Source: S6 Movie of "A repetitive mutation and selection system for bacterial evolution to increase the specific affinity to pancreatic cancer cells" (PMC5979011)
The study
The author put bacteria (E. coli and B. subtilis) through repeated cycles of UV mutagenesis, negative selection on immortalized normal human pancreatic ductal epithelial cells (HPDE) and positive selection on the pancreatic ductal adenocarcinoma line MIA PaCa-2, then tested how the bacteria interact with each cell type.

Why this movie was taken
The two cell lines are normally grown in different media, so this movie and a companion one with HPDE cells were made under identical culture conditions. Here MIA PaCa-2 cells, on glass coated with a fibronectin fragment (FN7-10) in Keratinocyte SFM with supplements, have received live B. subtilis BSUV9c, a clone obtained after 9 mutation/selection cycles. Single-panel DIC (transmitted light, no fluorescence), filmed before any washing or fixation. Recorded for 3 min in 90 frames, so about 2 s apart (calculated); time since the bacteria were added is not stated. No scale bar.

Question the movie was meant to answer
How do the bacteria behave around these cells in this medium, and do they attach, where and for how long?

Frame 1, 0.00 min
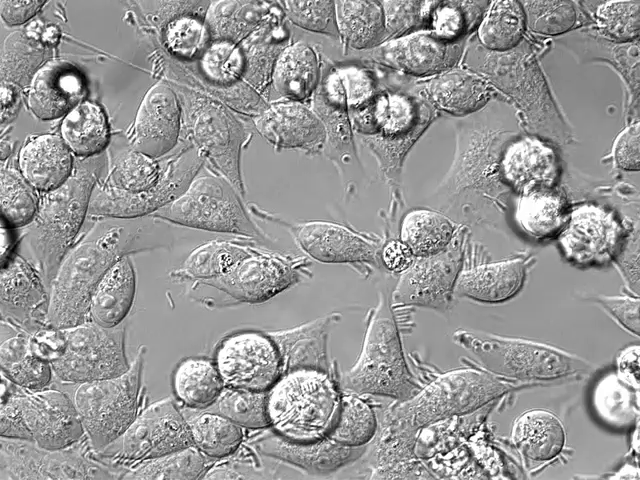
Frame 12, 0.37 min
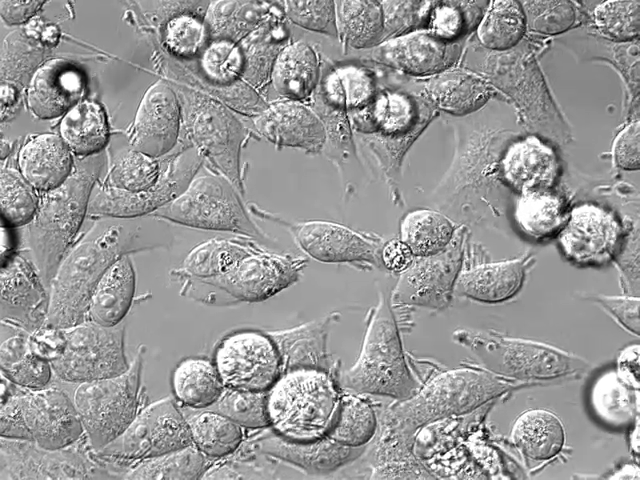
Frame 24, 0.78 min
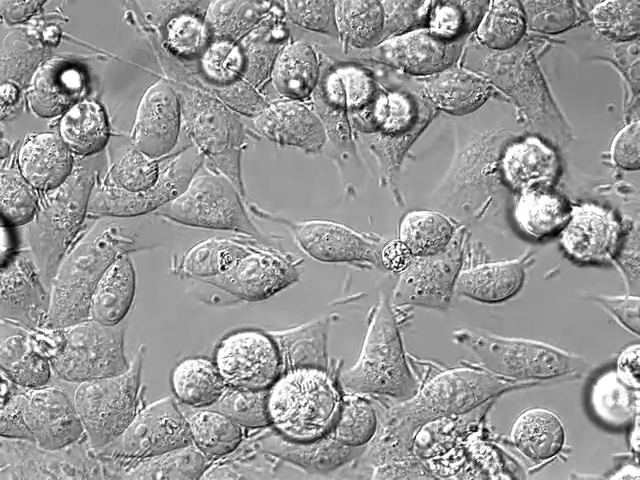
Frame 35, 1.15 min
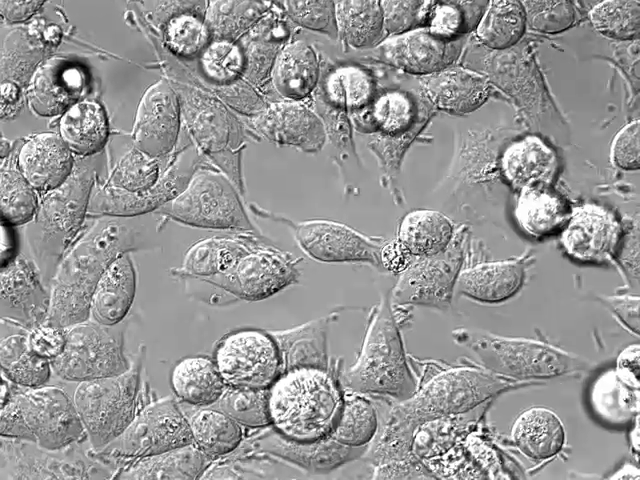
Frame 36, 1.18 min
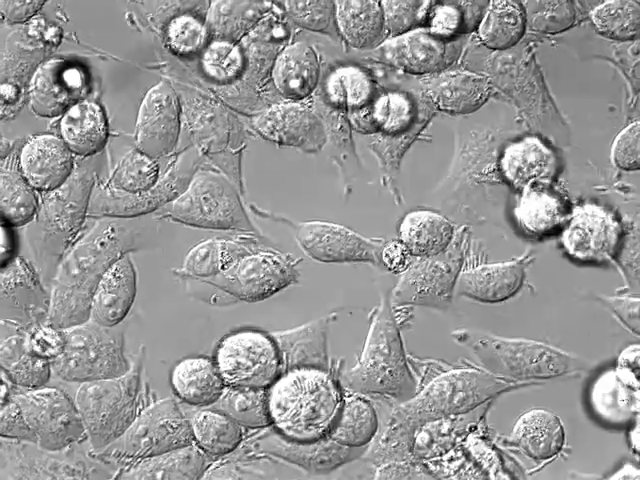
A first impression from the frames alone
BSUV9c rods stand end-on in ordered, near-parallel rows that stay at the same margins. Seen: several cells carry rows of blunt rods with one end at the margin and the other free. Spacing and tilt are similar within each row, and the main comb site is occupied for all 180 s. Known: B. subtilis has no widely established polar holdfast for animal cells, so lasting one-pole attachment is not the obvious expectation. Inference: selection may have favoured an adhesive pole, or rods may bind regularly spaced membrane structures. Crowding alone could also align neighbours, and some projections may be retraction fibres or microspikes. A DIC movie cannot separate these.

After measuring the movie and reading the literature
Mutant bacteria stand end-on in parallel rows
Bacillus subtilis selected to stick to pancreatic cancer cells stands end-on at cell margins, as its paper already reports, and in one movie at three margins the rods also line up side by side, nearly touching, for reasons this movie cannot settle.

What is missing comes first. No movie has immotile bacteria, visible flagella, labelled membrane or cells without bacteria, so the cause of the rows is untested. Rods were not tracked singly, and no other movie could be matched for rod density.

Blunt rods stand with one end at a cell margin in parallel groups at three sites in S6. Only one of the three, in the notch between two cells, gave a dependable measurement: a median of six rods per frame, angular spread 9 degrees, neighbours 6 degrees apart, spacing 4.4 pixels. An isolated rod is about 5 pixels across, so neighbours nearly touch, which argues against a widely spaced receptor pattern. The flank row looks parallel but was undercounted. The third failed the angle test, at 24.5 degrees, with crossing rods early on.

Randomly placed rods forbidden to overlap spread over about 26 degrees, fifth percentile about 12. The notch row is tighter. Yet the wider-rod null has a neighbour difference of 8.8 degrees, and the detector loses crossing rods. I regard order beyond crowding as suggested by one row only.

The rows change. Mean angle in the notch falls from about 87 to 60 degrees and on the flank swings from 7 to above 30 and back. Some rods leave. Joint tilting, exchange of members and refocusing are not separated. The site persists, but not every rod.

Elsewhere, end-on rods appear in three of five movies and a clear comb in none. A crowded S2 cluster of the same mutant on the same cell type is splayed, with 30 degrees of spread, although its box includes cell texture. That counts against crowding alone producing combs.

The paper already gives the main point: leading-pole attachment, polar adhesion molecules proposed, end-on rods drawn in Fig 6C, and stays over four minutes in S3 Fig. In S3 Fig wild type stays as long once attached, so selection raised how often rods dock rather than how long. The paper passages I read do not mention row order.

The nearest opened outside paper describes Brachyspira attaching end-on, first at cell junctions, and its upright palisade in the gut. What remains new is a limited description: B. subtilis in near-contact parallel rows on cultured cells, three sites in one movie. Contact packing of docked rods is my preferred but inferred explanation. Motor-stopped rods at equal density, with single-rod tracking and labelled flagella, would test it.

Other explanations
1. Ordered receptors or an adhesive pole gained by selection (about 0.1). For: the mutant docks far more often (Fig 5J). Against: wild type once attached stays as long (S3 Fig); spacing is about one rod width. Not tested by labelling.
2. Residual flow, focus or stage change setting a common tilt (about 0.15). For: large frame differences near frames 30, 35-37 and 60; row A's angle drops after frame 36. Against: A and B change at different times. Not excluded.
3. Daughter or chained cells lying side by side or end to end (about 0.1). For: two-tier look of row A. Against: rods leave singly.
4. Retraction fibres or microspikes (about 0.05). Against: blunt, rod-width, like the free bacteria, and some leave; genuine thin spikes on HPDE look different. No bacteria-free control.

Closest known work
PMC5979011 (source, opened): same polar docking and long stay; left over is only the parallel, near-contact rows. PMC2791440 (opened): Brachyspira pilosicoli attaches end-on to Caco-2, first at cell junctions, and describes the upright 'false brush border' palisade known in vivo but absent in that culture. Same: one-pole attachment, palisade, junction preference. Different: a spirochaete whose end invaginates the membrane; electron micrographs. PMC3406100 (abstract only): Salmonella near-surface swimming selects docking sites. PMC4550276 (abstract only): myxobacteria align by mechanical contact, no host cell. Seven searches, titles and abstracts only, gave no B. subtilis rows on animal cells; that is a limited absence.

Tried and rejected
Against my reading: row C failed the angle test; row B is undercounted; the null at width 3.5 px gives a neighbour difference (8.8 deg) near row A's (5.9); the detector favours parallel rods; S2's crowded cluster is not ordered; no other movie shows a clear comb; tilt is not separated from exchange, flow or refocusing. Set aside: spaced receptor lattice (spacing about one rod width), microspikes (rods leave). Technical: checks failed or returned nothing; third image row of a check was not used. Not run: single-rod tracking, scoring of S1 and S3, wall-shaped null.

